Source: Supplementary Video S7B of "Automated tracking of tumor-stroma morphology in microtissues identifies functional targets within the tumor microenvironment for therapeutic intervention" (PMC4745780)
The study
The authors grow LNCaP prostate cancer cells with PF179T cancer-associated fibroblasts embedded in extracellular matrix, film the cultures live, and measure fibroblast growth, movement and branching, with and without small-molecule inhibitors.

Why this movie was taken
It is one of five recordings (a DMSO control and four inhibitors at 3 μM). From file order this is probably FH-535, an inhibitor of WNT/β-catenin signalling; it could instead be PI-103, a PI3K/mTOR inhibitor. Left: GFP-labelled fibroblasts (green), imaged with an Incucyte FLR. Right: apparently the computed segmentation of the same field, white for pixels classed as fibroblast by local adaptive thresholding. The LNCaP organoids are present but not visible. The matrix is a Matrigel/collagen mixture. The paper notes background autofluorescence and imperfect focus in such recordings. Compounds were added after 4 days of a 14-day culture; whether the movie begins before that is not stated. The methods give one image per hour, but no clock or scale bar is visible.

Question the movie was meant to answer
How do the number, shape, spreading and movement of the fibroblasts change over time in this treated culture, if at all?

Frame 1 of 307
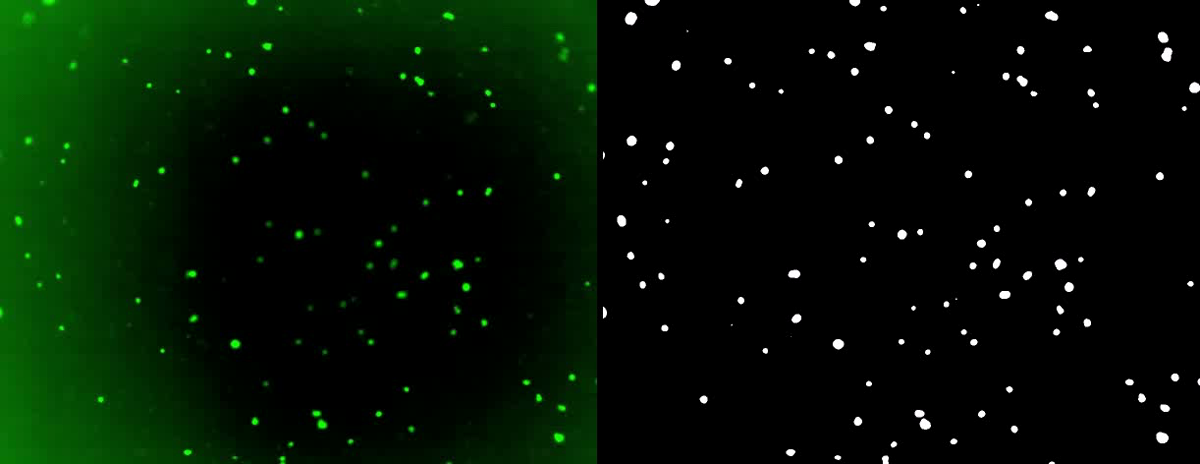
The fibroblasts are still single, rounded cells scattered through the matrix, with no visible protrusions and no network between them. About 95 GFP-labelled PF179T cells or tight pairs lie mostly apart as compact spots; the few elongated or paired ones could be touching neighbours, cells at overlapping depths or recent divisions. Smooth outlines suggest that they have not yet built the integrin adhesions and actin-driven extensions that fibroblasts typically use to grip collagen, elongate and crawl. Faint, blurred cells are probably out of focus in the gel or express less GFP.

In other 3D cultures, embedded fibroblasts spread into spindles, pull on and remodel the matrix, and exchange growth factors and matrix signals with tumour cells. LNCaP cells share this gel but are unlabelled, so their side of the exchange is hidden. The experiment asks whether an inhibitor, probably FH-535 against WNT/β-catenin signalling, alters fibroblast number, spreading, branching or movement.

Roundness here need not be a drug effect: all four companion cultures, including the one that is probably the DMSO control, start equally round, and 307 hourly images would span nearly 13 of the 14 days, so recording may precede dosing on day 4. The uneven background haze is probably matrix or medium autofluorescence, and the segmentation largely excludes it while missing some of the dimmest cells.

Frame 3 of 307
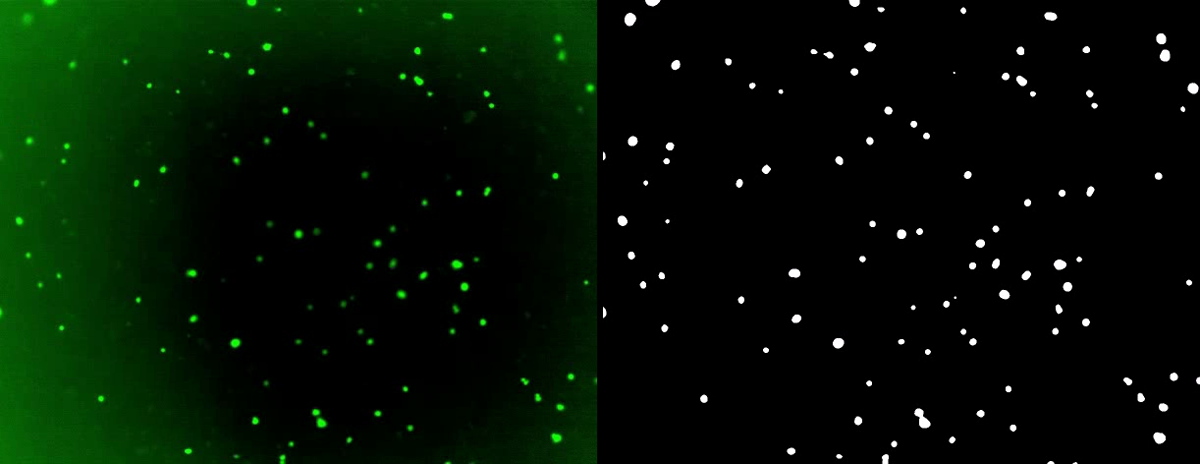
The population is still mostly rounded, but the first fibroblasts are beginning to spread. In the upper part of the field, the right-hand member of a neighbouring pair has put out a short, tapered extension toward the other. A cell near the lower right has also changed from round to slightly drawn out. These are probably early actin-driven protrusions testing the matrix for collagen to grip. One or two hourly images cannot show whether they will last, and the apparent pointing at a neighbour may be chance.

Cell number is essentially unchanged. The two adjacent cells near the bottom that now join in the segmentation were already touching or overlapping, so this is not clear evidence of fusion or division.

Cells toward opposite sides have shifted very slightly inward together, by less than a cell diameter. That shared motion suggests the gel settling or contracting, or a small focus change, rather than crawling. With so few cells spread, fibroblast traction is an unlikely main cause.

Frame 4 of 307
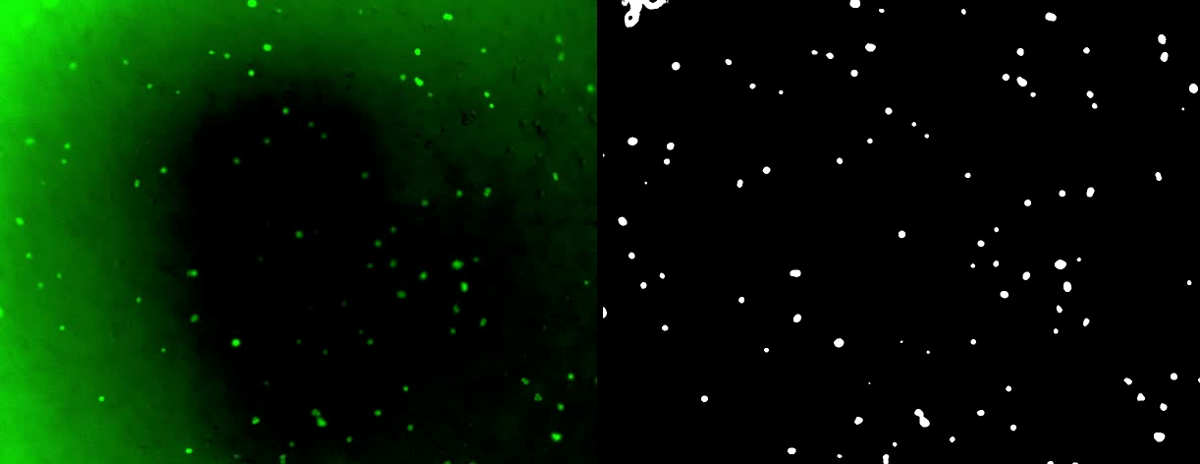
The fibroblasts stay in place and mostly rounded, so spreading has barely advanced over this single interval. The early extension on one cell of the upper pair is now too faint to confirm, meaning it may have retracted or simply lost contrast. One cell in the right-central cluster looks slightly more elongated, which could be early spreading, but one image is not enough to tell.

Nearly all the cells look dimmer while the surrounding haze has risen sharply toward the left, and several faint central cells have dropped out of the segmentation. Simultaneous dimming with unchanged positions argues against death or loss of GFP in individual cells. All four companion recordings, including the probable DMSO control, show the same haze rise at this image or the one before, so the cause is shared by the whole experiment: probably handling or medium addition shortly after embedding, not an inhibitor acting on these cells. The lower segmented count is therefore not a fall in fibroblast number, and the looped object in the upper-left corner is haze misclassified as cells, not a network.

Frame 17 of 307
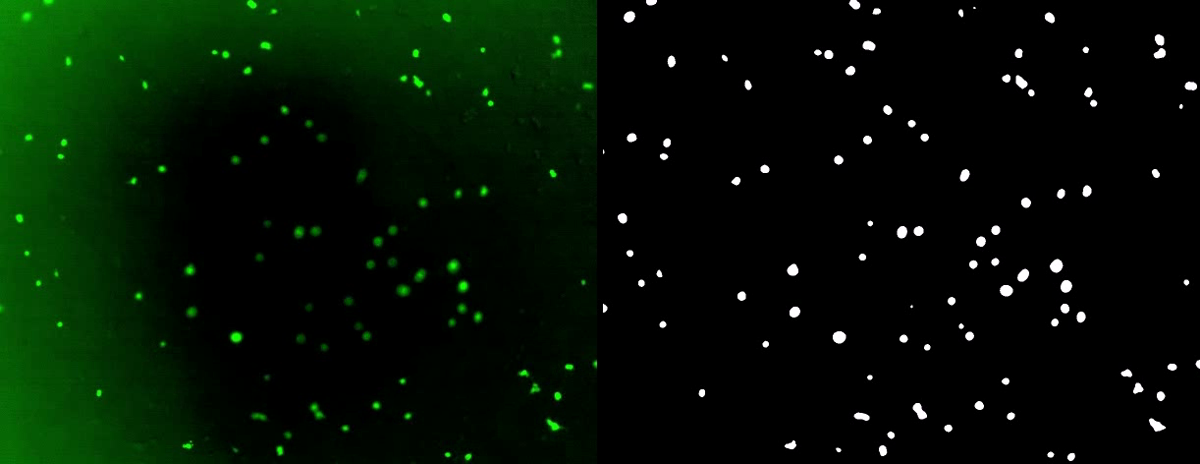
The fibroblasts are beginning to probe the matrix, but most remain compact and single, and none has built a network. A few outlines have become irregular or drawn out, including cells near the lower right, the lower-central cluster and one cell above the centre. These short extensions are probably actin-driven and forming tentative collagen contacts; no lasting branches have appeared.

The dim central cells have returned as the haze faded, supporting the earlier view that they had not died. The larger, brighter central spots, and the second cell now clear beside a central one, are not evidence of growth or division: focus shifts between central and peripheral cells, which probably lie at different depths. Blur can also hide small protrusions, so roundness is overestimated.

Neighbouring cells drift together, moving upward by up to about a cell diameter in the lower part of the field and hardly at all at the top. This graded motion suggests gel deformation or settling rather than crawling; early fibroblast traction could contribute. No inhibitor effect can be identified.

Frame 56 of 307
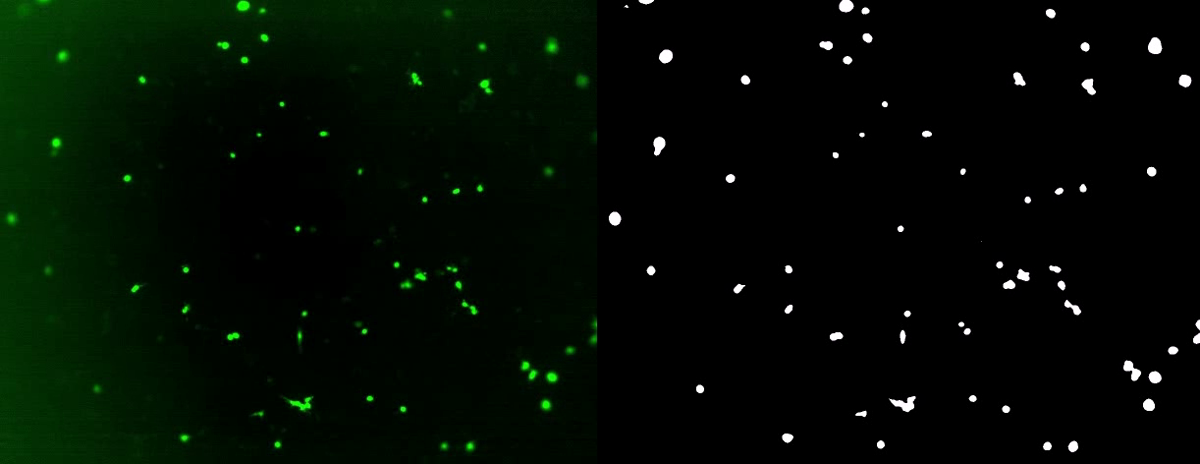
The fibroblast population is diverging: many rounded cells are disappearing while a few others spread. Loss is staggered and cell by cell. One of the central pair vanishes after frame 38, and a left-central cell briefly elongates and then fades while its neighbour stays bright. In the right-central cluster, one round cell breaks into several small bright pieces by frame 35, as an apoptotic cell would. Segmented objects fall from about 91 to 57. Unlike the earlier uniform dimming, this persists through repeated focus changes, so some cells have probably died and leaked their GFP; reporter silencing or movement in depth could explain others.

A lower-central pair of touching cells has extended several pointed processes since about frame 33 to 37, and a nearby cell has become a spindle. Both probably have enough collagen adhesion for actomyosin to hold an extended shape. Most survivors remain compact and near their original positions, so migration is slight and no network exists.

Anchorage failure or embedding stress could cause the deaths. Inhibitor action is not needed to explain them, because all four companion cultures, including the probable DMSO control, lose segmented cells over the same images.

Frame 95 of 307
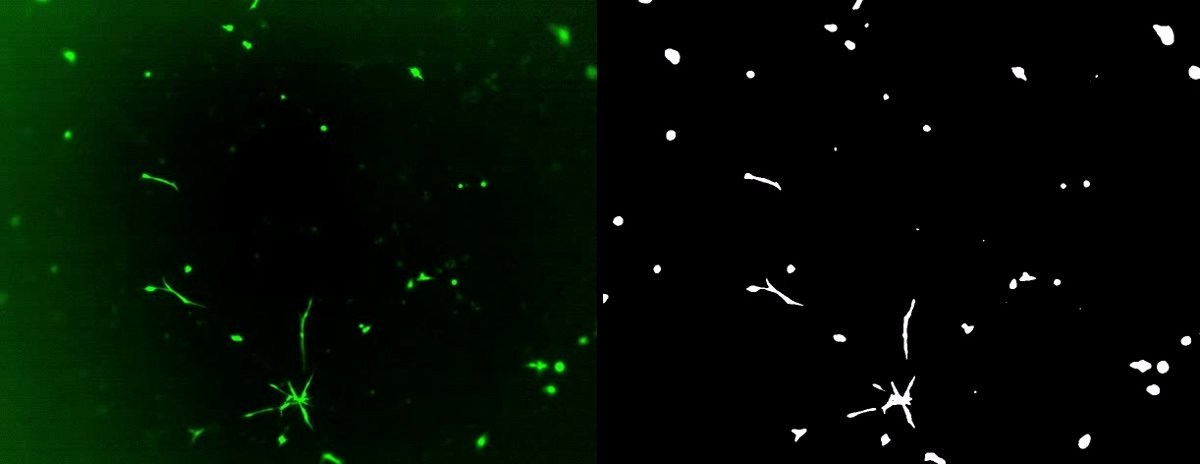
The surviving fibroblasts are now taking on the elongated form of matrix-adherent cells, while many rounded neighbours continue to be lost. The lower-central group lengthens its processes and becomes a star of several radiating arms, too crowded to say how many cells it contains. The spindle above it grows to several rounded-cell diameters in length; the round cell at its tip is no longer separate after about frame 75, so contact or overlap may add to that length. Two left-side cells also change from round to spindle, and one now meets a neighbour. Sustained lengthening suggests that adhesions are holding, with actin and probably microtubules supporting the processes.

Segmented objects fall to about 40. Around the right-central cluster, cells shrink and leave faint specks, continuing the fragmentation seen earlier and strengthening the case for death over reporter silencing.

Bodies move little, so this is mainly spreading. The same combination, many rounded cells lost while a minority spreads, is seen over these images in the probable DMSO control, so nothing here yet points to an inhibitor.

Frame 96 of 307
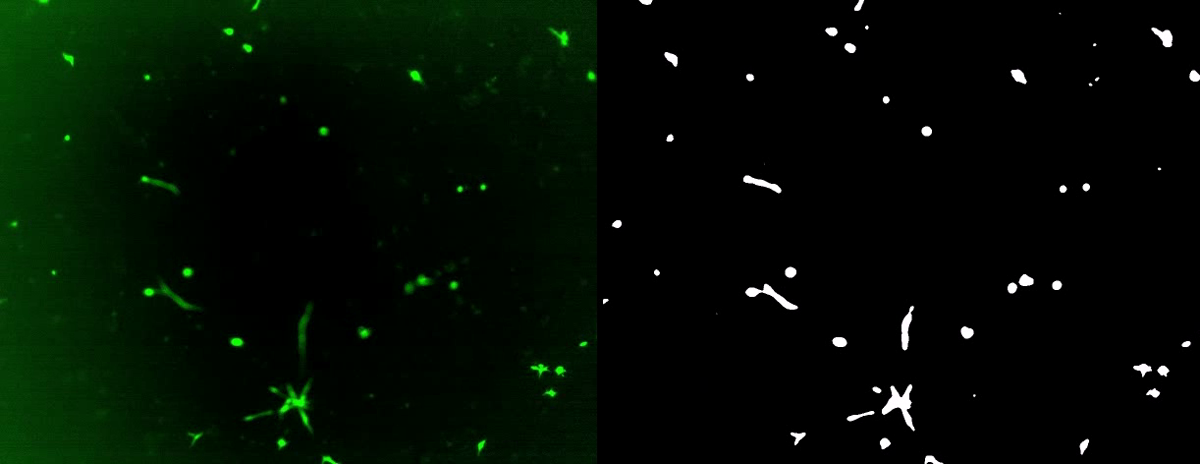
The fibroblasts have not measurably changed shape over this single interval, but a focus shift toward the peripheral cells shows that more of them have spread than the rounded outlines implied. In the trio near the lower right, two cells that looked round one frame ago now show short, pointed processes like their neighbour's. The upper-right cell tapers to a point, and a lower-left cell shows a small branched shape more clearly. All of these changing together is better explained by focus than by simultaneous outgrowth, so these processes, probably actin-rich and adhering to collagen, were already there. My earlier description of most survivors as compact therefore understated spreading at the periphery. Some cells near the left edge sharpen into small, smooth spots, so part of the population really is still rounded.

The central spindle's thicker outline and the star's blunter arms fit the same defocus, not retraction. The whole field also moves together by roughly a third of a rounded-cell diameter, which is plate or stage displacement, not crawling; relative to each other the cells hold their places. No new loss or inhibitor response is evident.

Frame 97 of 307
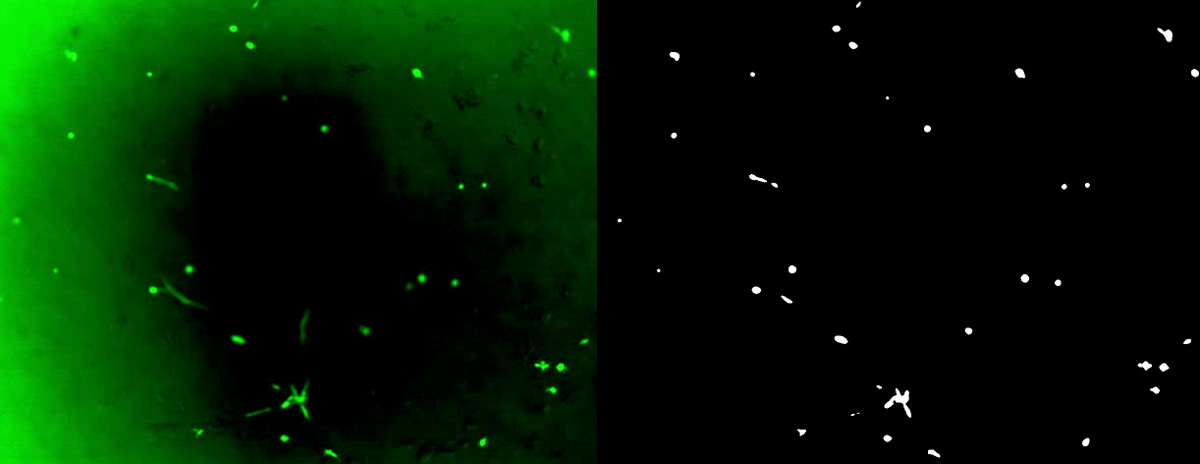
The fibroblasts keep their positions and shapes while their surroundings change abruptly, because the culture has very probably just been handled. Background fluorescence jumps along the left and upper sides, and the field shifts back by about a third of a cell diameter, undoing most of the previous image's displacement. All four companion recordings, including the probable DMSO control, jump in haze at this same image. If recording began at embedding with hourly images, this is about 96 hours, matching the day-4 compound addition. A haze shared by the solvent control cannot come from the inhibitor itself; fresh medium or the handling is likelier.

The star and the left-side spindles remain extended, so no rapid retraction is evident. The spindle above the star is still there, though the segmentation loses it and breaks one left-side spindle in two; reduced contrast, not death or fragmentation, explains this. Dark specks against the haze on the right could be unlabelled material or an image-processing effect. If this is dosing, the earlier losses and spreading preceded the inhibitor.

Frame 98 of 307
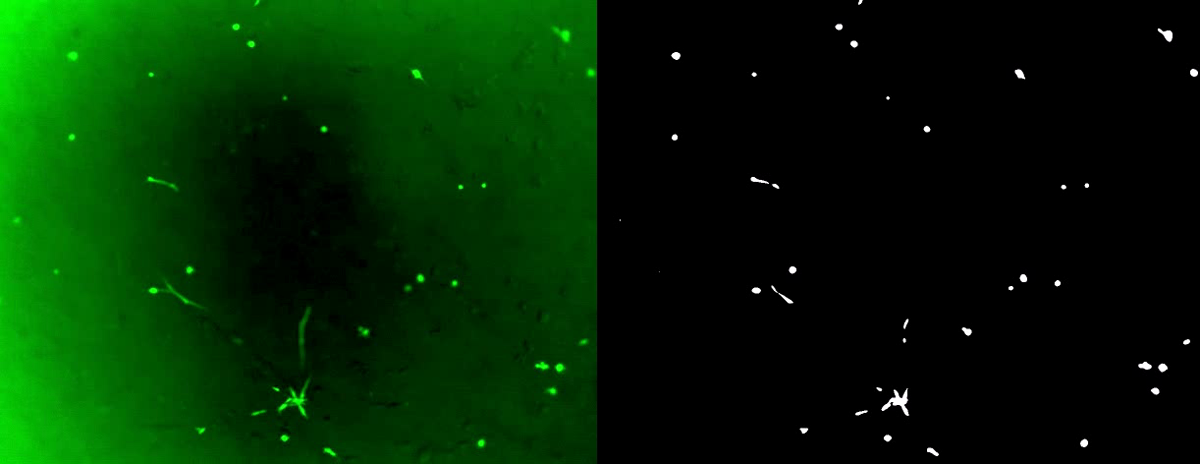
Most fibroblasts hold their places and shapes one image after the apparent handling, but one seems to have been lost. The bright, plump cell between the left-side spindle and the star is reduced to a faint trace and drops out of the segmentation, while similar cells nearby stay bright. Such a selective change fits membrane rupture and GFP leakage, although displacement out of focus during handling is possible. One loss so soon cannot be attributed to the inhibitor.

The spindle above the star reappears at nearly its earlier length, approaching one of the star's arms. It is still blurred, and the lower-right trio keeps its pointed processes, so focus has not yet returned; rather, the spreading haze lifts the dark centre enough for the thin cell to show again. This is recovered visibility, not rapid growth. Faint dark streaks between the left-side spindle and the star lack GFP, so they are not a cell process connecting the two; matrix, debris or an image-processing effect could cause them.

Haze has now spread over most of the field, as in the companion cultures.

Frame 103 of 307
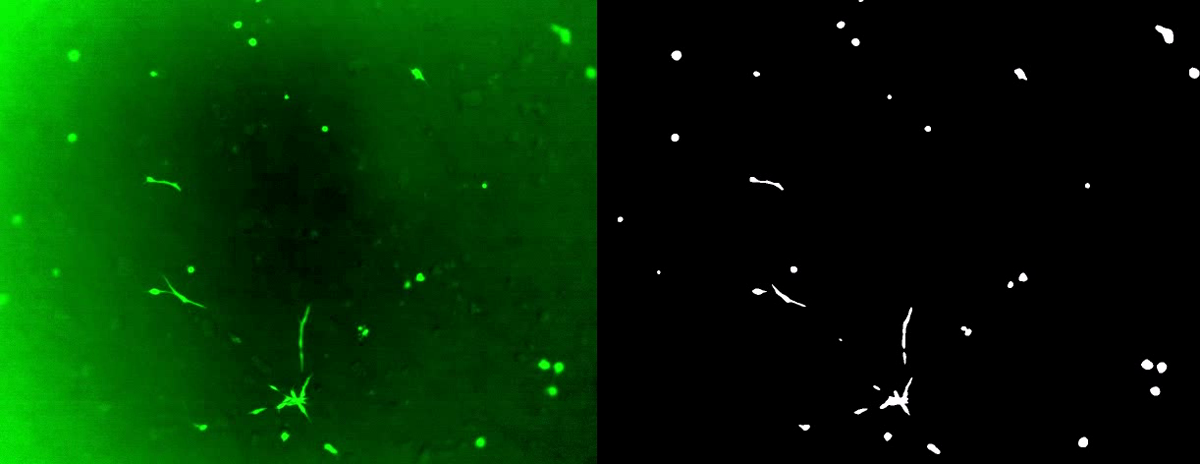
Small, rounded fibroblasts keep dropping out one at a time, while the spread ones hold their shape. On the right, the cell beside the central cluster is gone by frame 99. The left cell of the pair above it goes by frame 100, and a right-edge cell fades by frame 102. The first two vanish within single intervals while neighbours stay bright, suggesting membrane rupture and GFP leakage; the third coincides with a focus change and is less certain. The plump cell lost at frame 98 remains a faint trace even in sharper focus, which supports death over displacement.

A cell right of the spindle now resolves into several small bodies, probably apoptotic fragmentation.

The spindle and the left-side cells sharpen abruptly at frame 102 as the lower-right trio rounds off, so focus explains both. The spindle's narrow breaks could mark cells end to end, and a gap still separates it from the star. These deaths continue the earlier loss, so an inhibitor effect remains unproven.

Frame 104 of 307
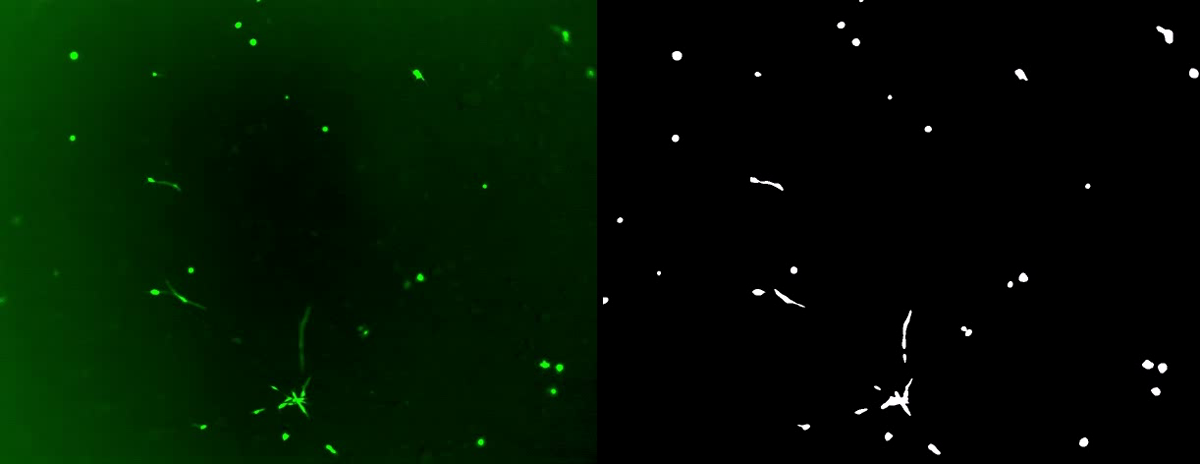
The fibroblasts do not visibly spread, retract, move or die over this interval. Haze and cell signal fall together while positions hold, and the segmentation, which uses local contrast, keeps nearly the same cells. Thin processes and faint cells dim most, even in the already dark centre, so a change in illumination, exposure or display scaling explains this better than simultaneous GFP loss. The faded rounded cells at the left and beside the right-central cell are therefore not new deaths.

The dimmer image helps separate GFP-rich, thicker cell regions from slender processes. On the left, one spindle is bright at both ends with a thin link, which could be two joined cells or one cell with a swollen tip. Below it, an oval body sends a fine process toward its neighbour's spindle, though overlap remains possible.

Two companion recordings fall by the same amount at this image or the one before, so the drop belongs to the recording, not to these cells. It does not undo the case for handling at frame 97, when every culture's haze rose together.

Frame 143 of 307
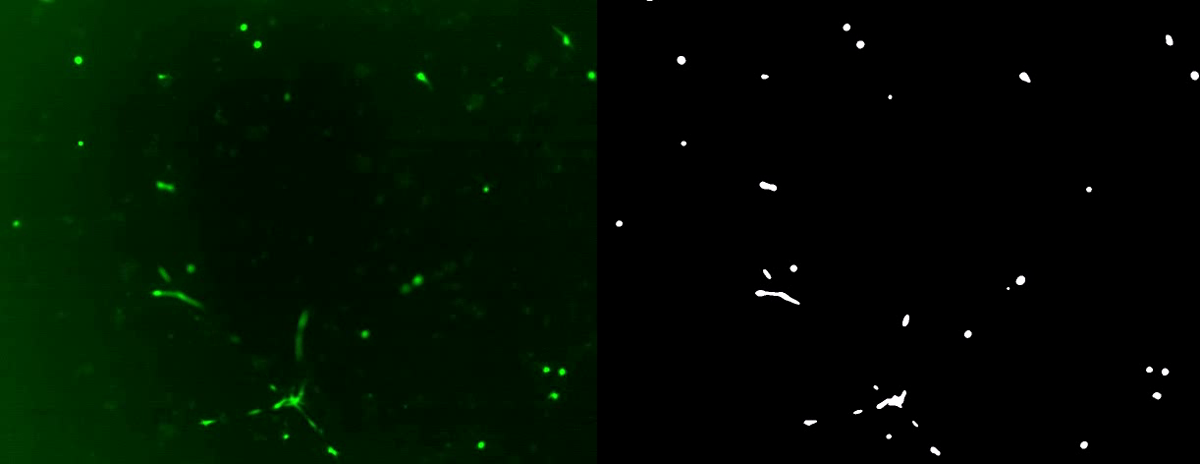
The spread fibroblasts are now remodelling their shapes: some processes shorten or break while others persist. The upper left-side spindle shortens steadily to about half its length, even in sharply focused images, which fits adhesion release and actomyosin drawing its ends together. Below it, the oval cell and neighbouring spindle keep their Y-shaped contact through frame 132, with a bright swelling on the upper arm around frame 114. By frame 137 the upper arm has separated, and it remains a short piece, either a severed process or a cell losing contact.

The star keeps its core, and its outer processes redistribute. A slender one now runs toward the cell below, and a lower-left neighbour is drawn out toward the star. Contact is unproven, and there is no wider network.

One central rounded cell vanishes between frames 130 and 137, so loss continues more slowly. The supposedly apoptotic cluster right of the spindle becomes a single lasting rounded body by frame 130, so my claim that it was fragmenting was too firm. Retraction could be ordinary process turnover, but the treated culture now departs from the probable DMSO control: since frame 97 the fibroblast area segmented there has grown about 2.5-fold through new branches, while here it has not grown.

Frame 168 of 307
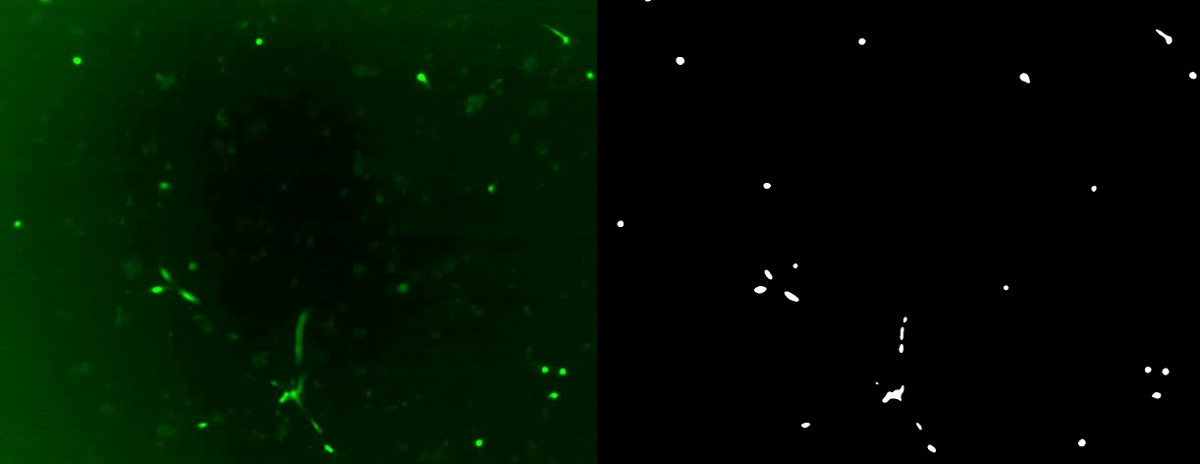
The fibroblasts are still being lost one by one, while several spread survivors draw in. Six small, rounded cells vanish: one of the top pair, its left-hand neighbour and the cell below the star between frames 147 and 151, then one at the left and two right of centre by frame 160. Nearby cells stay visible, so death with GFP leakage is likelier than a focus change, and my impression that loss was slowing now looks wrong.

On the left, the thin link between the oval cell and its spindle is gone by frame 164, and the spindle becomes shorter and brighter, suggesting retraction that concentrates its cytoplasm. The upper piece persists, favouring a separate cell over a severed process. The short spindle above is rounding up, and the star's left arm has faded as its neighbour compacts.

These changes fit weakening adhesion or failing health, but not every cell follows: the central spindle, the star's lower-right arm and the upper-right cell stay extended. Inhibitor action remains possible but unproven.

